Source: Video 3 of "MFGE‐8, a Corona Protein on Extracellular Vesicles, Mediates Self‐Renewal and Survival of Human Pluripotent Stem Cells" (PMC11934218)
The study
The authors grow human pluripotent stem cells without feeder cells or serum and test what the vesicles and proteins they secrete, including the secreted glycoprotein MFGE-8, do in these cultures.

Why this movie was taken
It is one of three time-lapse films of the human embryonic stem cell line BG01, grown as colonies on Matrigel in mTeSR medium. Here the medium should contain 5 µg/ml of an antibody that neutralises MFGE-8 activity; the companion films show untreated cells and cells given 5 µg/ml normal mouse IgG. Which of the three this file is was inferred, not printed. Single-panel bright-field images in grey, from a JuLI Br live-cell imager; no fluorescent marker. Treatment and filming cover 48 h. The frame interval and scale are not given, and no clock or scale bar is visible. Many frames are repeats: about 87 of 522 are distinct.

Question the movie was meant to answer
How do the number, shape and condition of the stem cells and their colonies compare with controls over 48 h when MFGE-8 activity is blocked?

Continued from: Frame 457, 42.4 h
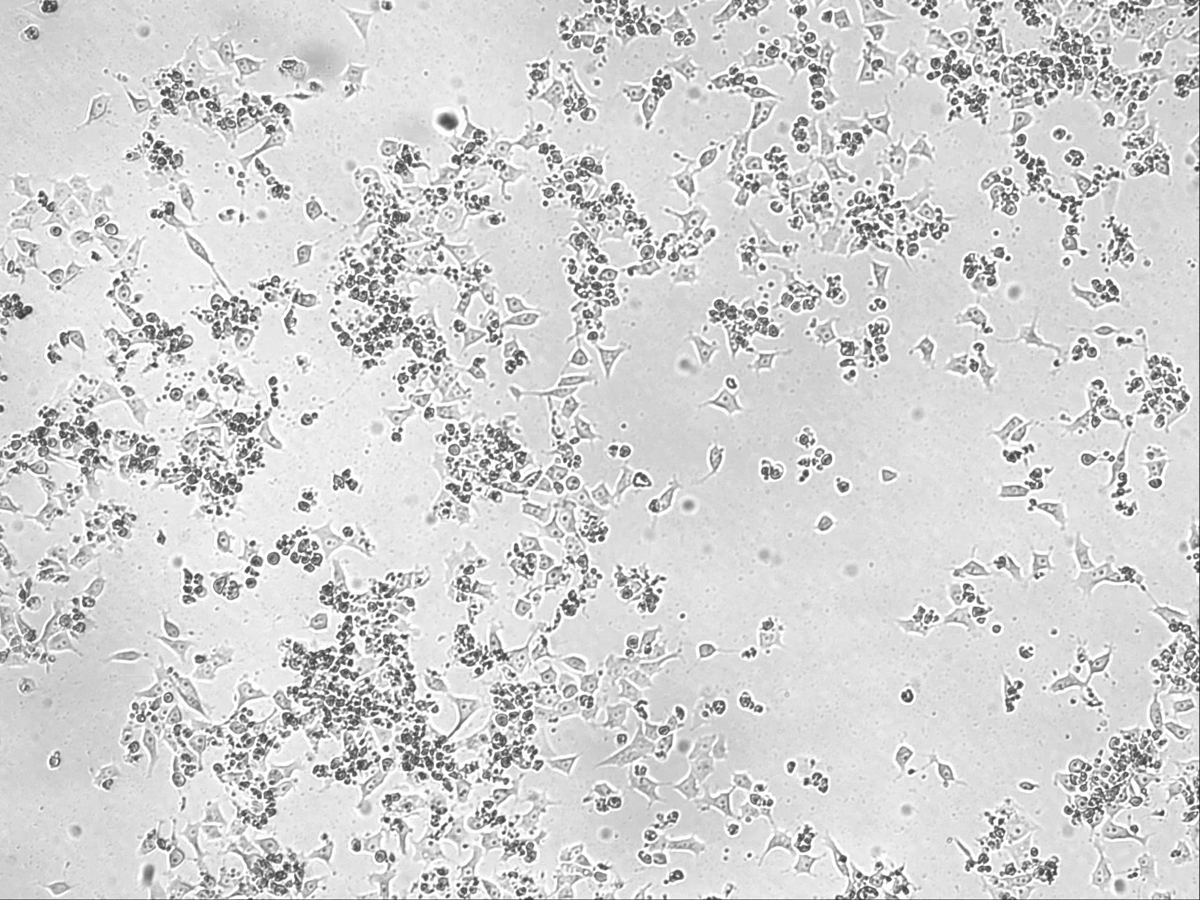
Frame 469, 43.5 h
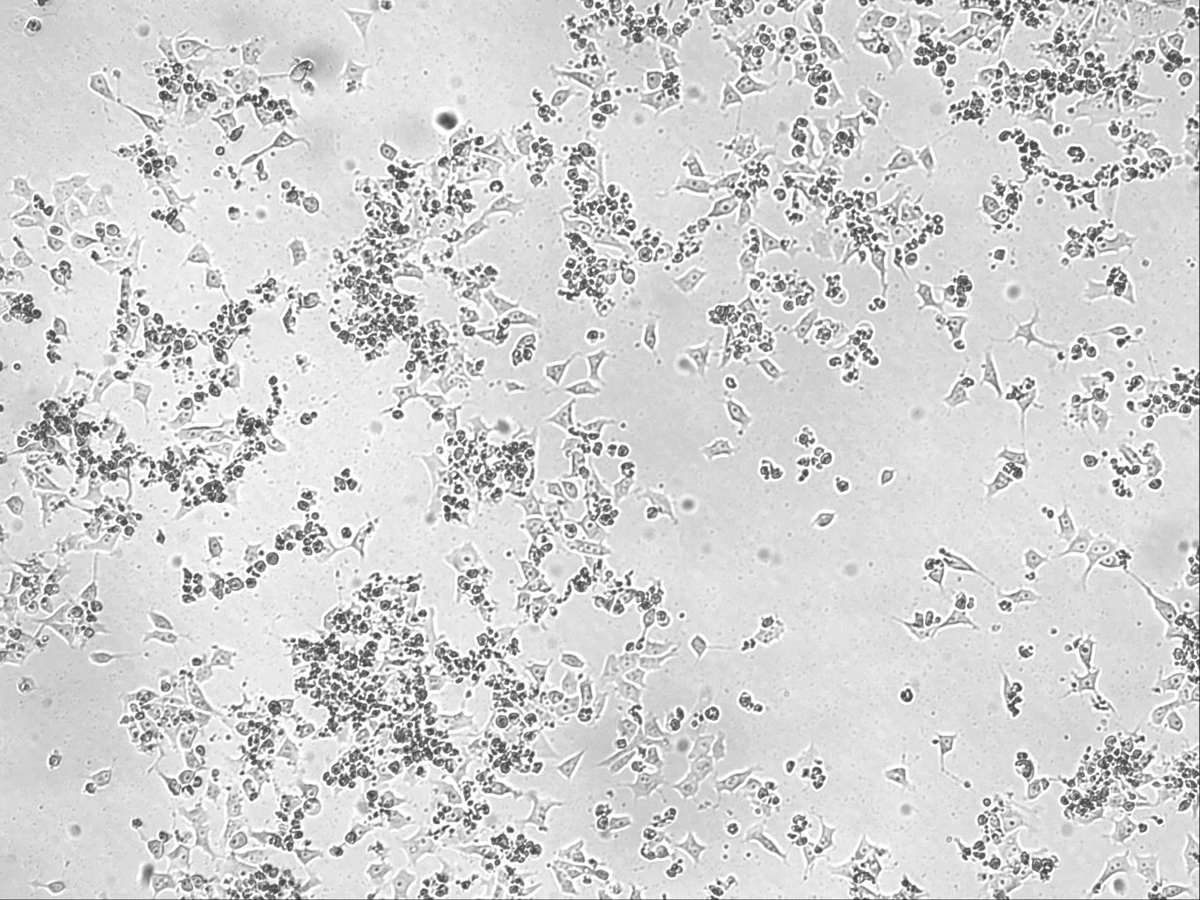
The surviving cells are still reorganising the colony remnants, alternately pulling them tight and spreading them out, with no lasting recovery of the sheet. Above the lower colony, the compact clump of rounded cells draws back out into a chain by about 43.0 h, with spread cells at its end, while nearby debris on bare matrix stays put. Living cells probably tow it, and its rounded members remain attached to one another. The central knot's left margin spreads again as a thin, concave lamella, so the retraction at 42.4 h was temporary.

Contraction dominates elsewhere. The strand hanging from the top colony gathers into a dense clump, leaving bare matrix below it. In the lower colony's gap, the triangular cell is still there at 43.0 h; by 43.5 h its taut shape is gone, and probably the same cell lies flattened along the gap's rim. Elongated left-flank cells shorten into a separate group, as actomyosin tension probably outpulls their junctions. Motility and matrix grip therefore persist without stable cohesion. New death cannot be counted within these clumps.

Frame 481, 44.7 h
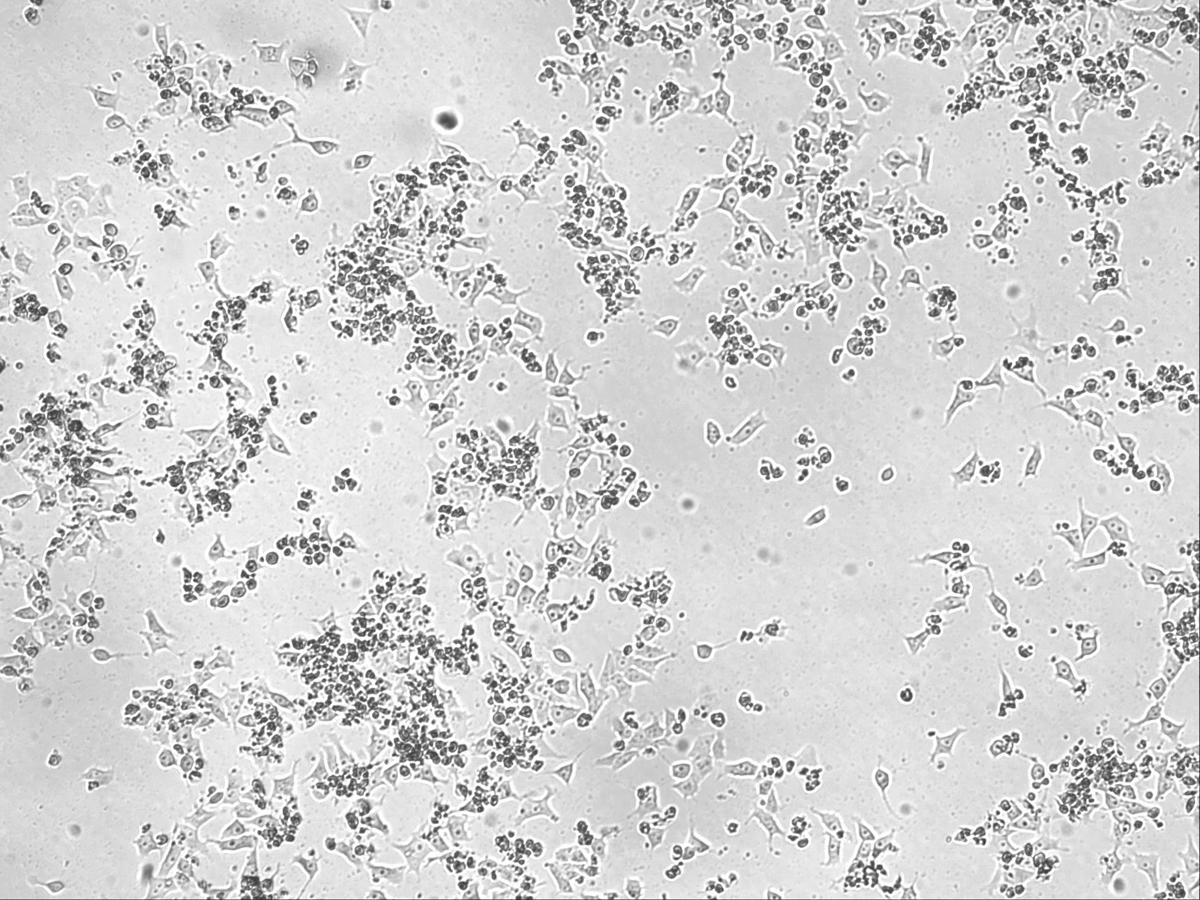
The living cells are still trading one contact for another, and the left-hand remnants come out of it more divided. The strand beside the left-margin knot splits by 44.1 h. Its right half then swings into a vertical strand that meets the clump below, while the link between that clump and the knot is lost by 44.7 h. Cells on the knot's torn side are drawn into parallel spikes, suggesting that they are still gripping the matrix while actomyosin pulls them back.

Right of the colonies, the long process reaching toward the margin is gone by 44.1 h, but separate small groups link into a branching chain by 44.7 h, so isolated cells can still make contacts. Above the lower colony, the rounded chain curls at one end beside a spread cell and bunches at the other, again consistent with towing. The central knot keeps its thin, concave left lamella, though somewhat reduced, so living cells at its edge hold their grip on the matrix even beneath a mass of rounded ones. Dense rounded cells persist, with no clear recovery; new death remains uncountable.

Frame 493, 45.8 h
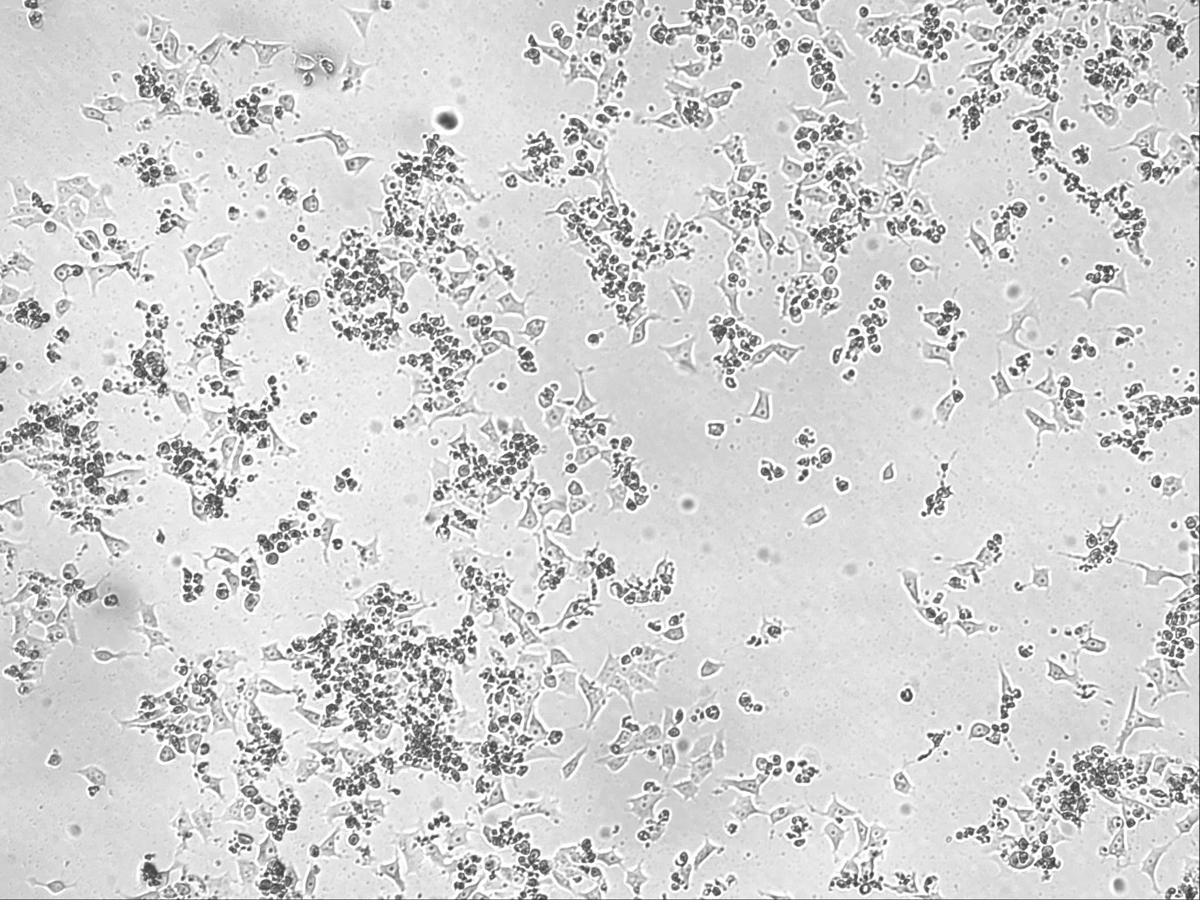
The colony remnants are dividing further as contraction gathers cells into knots, although survivors still grip and explore the matrix. The large left colony, still mostly joined at 44.7 h, parts into an upper clump, a compact rounded knot and a looser lower group by 45.8 h. Its thin link to the upper sheet's remnant is also lost. Below the left-margin knot, the neighbouring clump regains contact by about 45.2 h, then draws away and compacts by 45.8 h. The break I described at 44.7 h was thus briefly repaired; probably, actomyosin tension again overcame a few new junctions.

The rounded chain above the lower colony splits into groups near spread cells, so it is towed apart as well as together. The branching chain right of the colonies breaks up by about 45.2 h, while cells nearer the right margin extend long processes. Lower-left flank cells also fan out spikes. Matrix adhesion therefore outlasts stable cohesion here, which argues against a simple failure of integrin grip. New death remains uncountable within the clumps.

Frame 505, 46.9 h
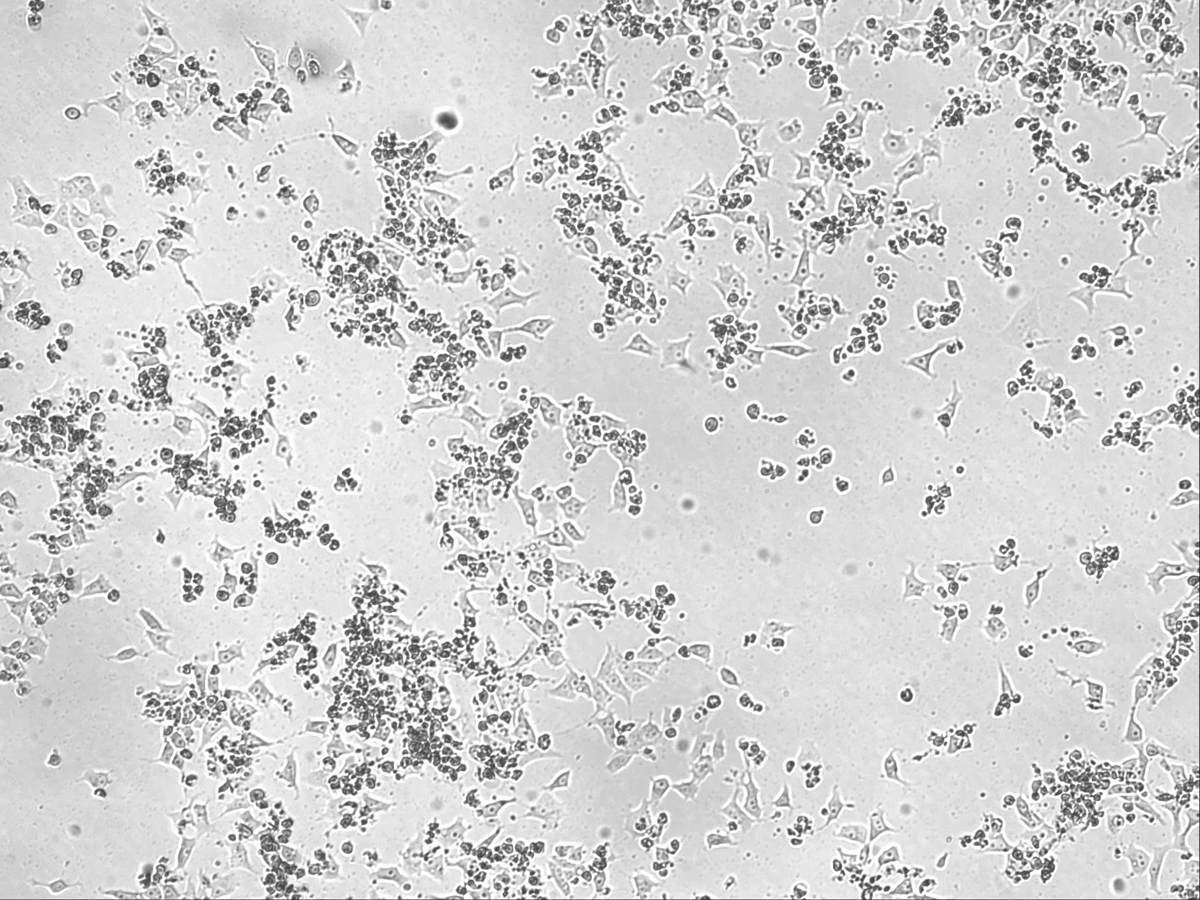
The surviving cells are still making and breaking contacts, so the remnants partly regroup while the lower colony divides. In the large left colony, the rounded knot loosens and regains contact with the groups above and below by 46.9 h, so the separation I described at 45.8 h was short-lived. Near the right margin, a stretched cell and its neighbours now link a clump to the colony below.

The lower colony draws up into a peak by about 46.3 h, with a spindle-shaped cell extending onto bare matrix. That cell then shortens, and a crowded left shoulder separates by 46.9 h. Protrusion and traction probably reshaped the colony before contraction outpulled its weak junctions. Left-flank cells also withdraw many of their spikes.

Two isolated cells in the open area appear to round up, showing lost grip but not necessarily death. Dense rounded cells persist and the sheet has not recovered. The companion films stop at a frame matching about 43.5 h on this clock, so they give no comparison for these last hours.

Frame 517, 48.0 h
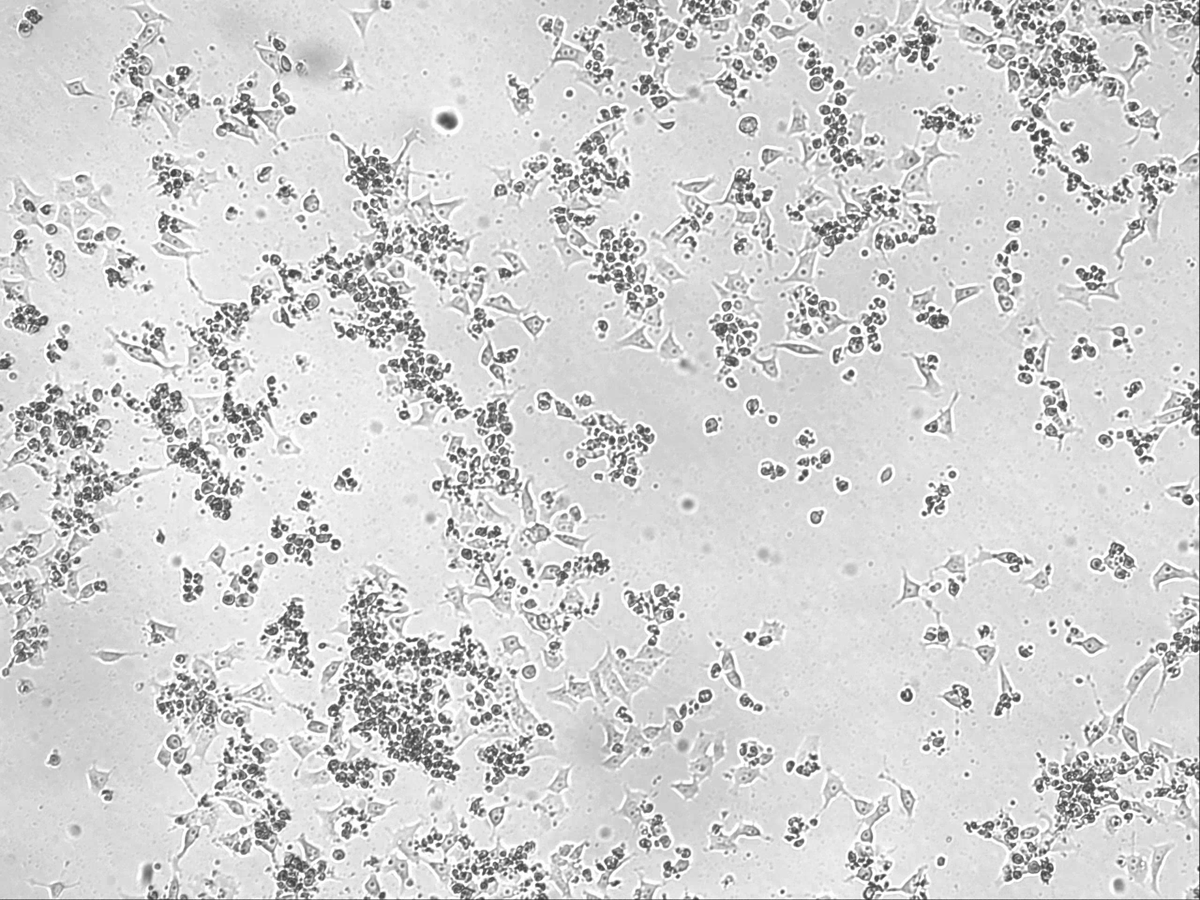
The surviving cells end the film still pulling, crawling and re-spreading, without rebuilding stable colonies. In the large left colony, the upper group tightens into a knot whose edge cells draw out long processes by 47.4 h, while its body narrows into a dense strand. This suggests actomyosin contraction against persistent matrix grip. That colony touches the clump to its left by 48.0 h, but the arc of rounded cells beside the central strand loses its link by 47.4 h and compacts into an isolated clump. The lower colony's peak also shortens, and its left shoulder stays separate.

Near the upper-left colony, an apparently isolated round cell becomes angular by 47.4 h, probably re-spreading, so some rounded cells remain viable.

Over 48 h, the cultures went from spreading and fusing to losing sheet cohesion, with probable apoptosis: rounded cells cover about 8% of the field, some fifteen times the start. Many survivors kept adhesion and motility. The two companion films ended as continuous sheets, so filming and time in culture alone explain this decline poorly. It fits MFGE-8 blockade, provided this is the antibody film.

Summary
Human embryonic stem cells live here as epithelial sheets. Integrins grip Matrigel, E-cadherin is known to join neighbours, and actomyosin probably pulls on both. Losing these contacts can kill: blocking integrin β1 during seeding abolished adhesion and led to death (PMC6262870), and separation into single cells kills through ROCK (PMC10787008). From 0 to 12 h, colonies spread, fragmented and exchanged cells. By 18–26 h they had fused into large sheets of broad, flattened cells, with proliferation possibly adding coverage. Rounded cells increased from about 10 h onward, long before the sheets shrank. Attached area peaked at about 74% of the field near 31 h, while seams stretched and tore. By 34.6 h, holes opened inside the sheets and fragments appeared among the rounded cells, consistent with apoptosis. By 38 h, colonies had become strands and islands, and the lower colony tore open by 39.1 h. From 40 to 48 h, survivors crawled, re-spread and made brief new contacts, but contraction kept gathering remnants into dense knots without rebuilding a sheet. Matrix grip and motility persisted in many cells throughout.

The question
Compared with the two companion films, probably the untreated and IgG cultures, this one does badly. All three start alike: attached cells cover about a quarter to a third of the field and rounded cells 0.5–0.6%. At the frame matching 43.5 h, the companions are continuous sheets covering 82% and 97%, with rounded cells at 2.3% and 1.5%. Here coverage has fallen to about 69%, much of it clumps and fragments, and rounded cells cover about 7%. Cell shape diverges first: by 12–18 h cells here flatten and edges stay spiky, while companion cells stay packed until about 30 h or later. Rounded cells rise next, and breakup follows after about 31 h. The comparison supports a need for MFGE-8, or harm from the antibody. It rests on one field per condition, on assuming equal frame intervals and handling, and on the unprinted identity of this film. Exact cell numbers cannot be counted in the clumps.

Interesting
1. Living cells hauled rounded, probably dead cells (about 3–8 h; again around 41–46 h), while debris on bare matrix stayed put. MFG-E8 can bridge phosphatidylserine to αv integrins (PMC6901335), so attachment without visible engulfment could mean a block in clearance after tethering. Towing is likely, the block speculative. Annexin V imaging with a pH-sensitive engulfment dye, with and without MFGE-8, would test it.

2. Cells here spread more, not less, before they failed: early coverage grew at least as fast as in the companions, and cells flattened by 12–26 h. If MFGE-8 simply helped integrins grip, blocking it should reduce spreading. Loss of colony compaction or of a survival signal fits better. I am fairly sure of the sequence, unsure of the cause. Adding back MFGE-8, with E-cadherin, OCT4 and caspase staining at 12–24 h, would separate weak junctions, differentiation and death.

3. Some isolated cells rounded and then re-spread (40–41 h, 47 h), while at least one broke into beads by 38.0 h and stayed so. Rounding may therefore be reversible, or a tolerant subset may be selected. I am moderately sure; tracking with a caspase reporter and ROCK inhibition would test this.

